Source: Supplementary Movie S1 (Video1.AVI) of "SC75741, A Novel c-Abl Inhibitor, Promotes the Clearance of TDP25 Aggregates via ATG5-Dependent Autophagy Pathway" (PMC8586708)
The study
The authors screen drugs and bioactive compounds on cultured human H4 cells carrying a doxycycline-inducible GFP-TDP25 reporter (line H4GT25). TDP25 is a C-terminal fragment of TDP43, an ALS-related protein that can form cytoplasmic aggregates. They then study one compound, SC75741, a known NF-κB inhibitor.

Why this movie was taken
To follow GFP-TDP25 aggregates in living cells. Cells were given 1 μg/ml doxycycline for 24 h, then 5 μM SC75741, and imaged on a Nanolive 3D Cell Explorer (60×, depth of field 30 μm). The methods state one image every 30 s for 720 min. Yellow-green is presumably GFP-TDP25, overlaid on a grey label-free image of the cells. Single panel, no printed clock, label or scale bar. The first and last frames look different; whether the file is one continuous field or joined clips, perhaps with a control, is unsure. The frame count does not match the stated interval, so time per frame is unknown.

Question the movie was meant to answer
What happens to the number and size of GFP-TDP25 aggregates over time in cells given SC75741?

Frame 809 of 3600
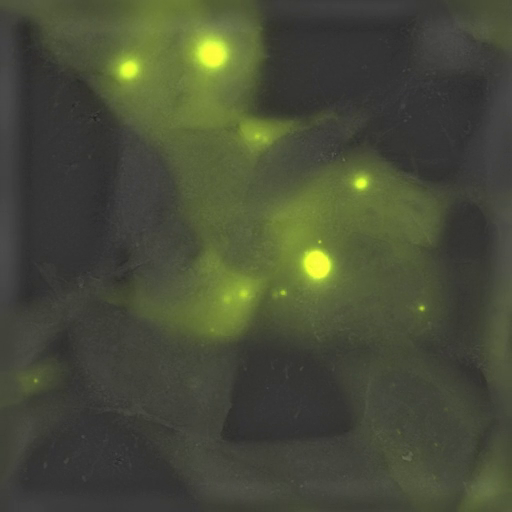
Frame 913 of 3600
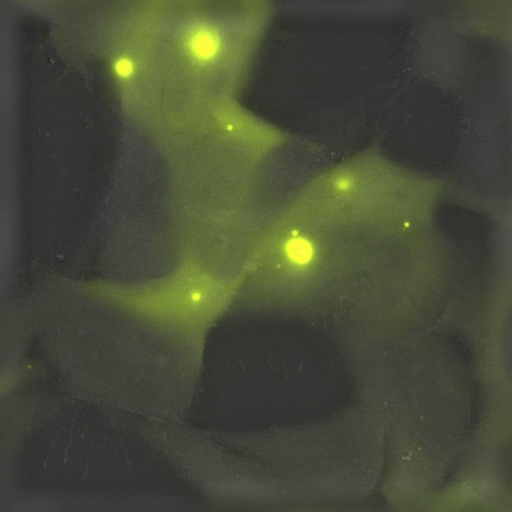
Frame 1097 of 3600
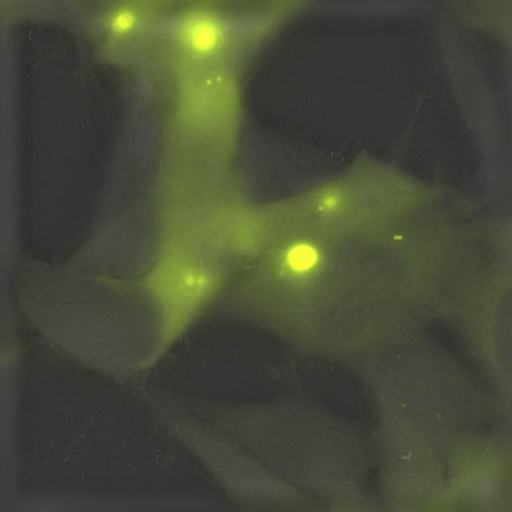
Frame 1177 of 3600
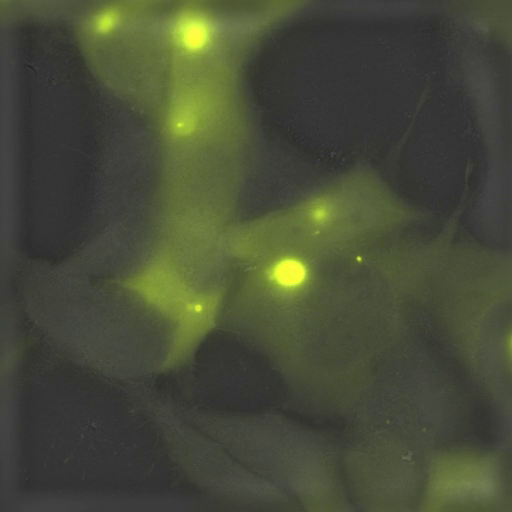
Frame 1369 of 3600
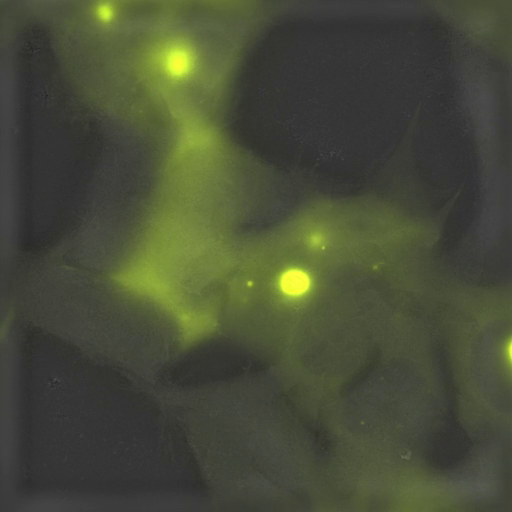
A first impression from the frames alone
A small punctum repeatedly leaves and returns to much the same face of the large inclusion. Seen: a punctum is at or against the inclusion near 913, 1177, 1913, 2225-2361 and 3289, and clear of it at 1027, 1232, 1369-1848, 1950-2156 and 3387. Apart from 913, where it sits on the upper edge, most contacts and departures occur on the flank facing the central column, opposite the nucleus. Repeated return is less expected from free diffusion through the whole cell. Inference: tethering, a microtubule track converging near the inclusion, or confinement in a narrow lobe could bring it back; a shell or gel-like surface could prevent fusion. Identity is not continuous, so several puncta may be involved.

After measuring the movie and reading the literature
Small aggregate repeatedly meets a large one
In one drug-treated human cell, small TDP25 clumps came up to one large clump several times, mostly on the side away from the nucleus, and on several occasions moved off again; what brings them back was not tested.

What would decide this, labelled microtubules, motor block, 3D tracking and an untreated control, is not available. What follows is one inclusion in one cell.

The visits are real. Following the inclusion through the kept frames, bright puncta come close to its rim in 7 clusters of frames between 721 and 3379, and 4 of the first reader's 5 contacts are clear; the one at 1177 is a smear. Of 49 near peaks, 47 lie at 90-225 degrees, the side away from the nucleus.

Corrections matter. Contacts span about 110 degrees and the inclusion's outline turns between them, so the bias belongs to the cell and not to one patch. Another punctum approached from the upper right near 1240. Many frames are blends that turn one spot into two fainter ones. After 2287 the spot becomes a shoulder on a saturated disc and is lost; a bulge near 3229 becomes a free spot by 3307. It may have merged and budded, or been hidden.

Is return surprising? Between 1237 and 2330 one track wanders about 110 px away and comes back, without step persistence and with flattening displacement. In simulated confined walks, two visits occur in 14-40% of runs, so return alone needs no tether. Dwell is at the edge of chance (P about 0.03-0.10) and becomes ordinary with slowing at the surface.

Other measurements go against a plain random walk. The contact angle is too narrow (SD 8 degrees; P 0-0.012 free, 0-0.13 with adhesion), simulated walks put 14-35% of contacts beyond 225 degrees where I see 1 of 49, and short-lag displacement rises with an exponent near 1.4, though blending may add to that. With two independent visits, hand-drawn flat outlines and post hoc tests, this leaves a guided path open. I give random motion with occasional adhesion about 50%, a guided path about 25%; a tether is unlikely.

The paper uses the movie only for fewer and smaller aggregates, and the panels cited with it, Fig. S1B,C, are static counts. Nearest known: polyglutamine aggregates in human cells move mostly at random, fuse and fragment, and aggresomes grow by diffusion. TDP25 inclusions are gel-like, which would suit touching without prompt fusion. What remains new is a single TDP25 example with a biased contact side of unknown cause.

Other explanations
1. Microtubule- or filament-guided path (about 25%). For: narrow contact angle, empty underside, short-lag exponent about 1.4, radial return from about 2050 to 2220. Against: no step-to-step persistence; no filament label; blending and unknown interval hide brief runs.
2. Tether to a fixed patch (about 5%). Against: excursions to about 110 px and outline rotation between contacts.
3. Depth overlap only, different particles (about 15% overall; more likely at 1165-1183 and 2287-3229). For: flat projection, saturation, focus change. Against: crisp punctum moving beside the rim at 889-913 and 2239-2275.
4. Fusion at 2287-2455 and fission at 3229-3307 (about 15%, for that pair alone, not exclusive of the others). For: shoulder rounds off, bulge re-emerges near 150 deg. Against: saturation; about 800 frames without identity; focus shift at 2410-2430.
5. Confined diffusion with no adhesion: dwell P 0.03-0.10, angle P 0-0.012; unlikely in the outlines tried, not excluded given their roughness.

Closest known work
Nearest, opened in passages: PMC6322900. Polyglutamine in HEK cells: clusters move overwhelmingly at random, fuse and fragment; under 3% show directed, nocodazole-sensitive motion; aggresomes grow mainly by diffusion; late ones are dense. Same: small particles meeting a large inclusion in human cells. Left as new: only that the protein is TDP25 and that one inclusion shows approach and separation over a long movie, with a narrow contact side; n = 1.
PMC6749095 (opened in passages): yeast huntingtin; particles diffusive (alpha 1.00), gel-like inclusion, proposed growth by collision.
PMC8368079 (opened in passages): yeast huntingtin inclusion growth fits random collision.
PMC9171420 (opened in passages): GFP-TDP25 inclusions in neurons gel-like, FRAP recovery about 0.2; no contact dynamics in passages read.
PMC10023653 (opened in passages): large cytoplasmic TDP-43 inclusions exchange little; fusion concerns anisosomes.
PMC9033585, PMC1896156 (abstracts only): aggresome assembly at the centrosome, dynein/Hook2; general support for rival 1.

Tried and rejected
Source interval from noise periodicity: several candidate periods, no unique answer, so no speeds in physical units. Merging judged from inclusion size: rejected, step coincides with focus change. Fixed patch: disfavoured by outline rotation. First simulation extended by a scan over step size, outline and adhesion; neither reproduces the contact angles well. Not run: segmented, frame-by-frame cell outline as the null; 3D and drug tests are impossible here.

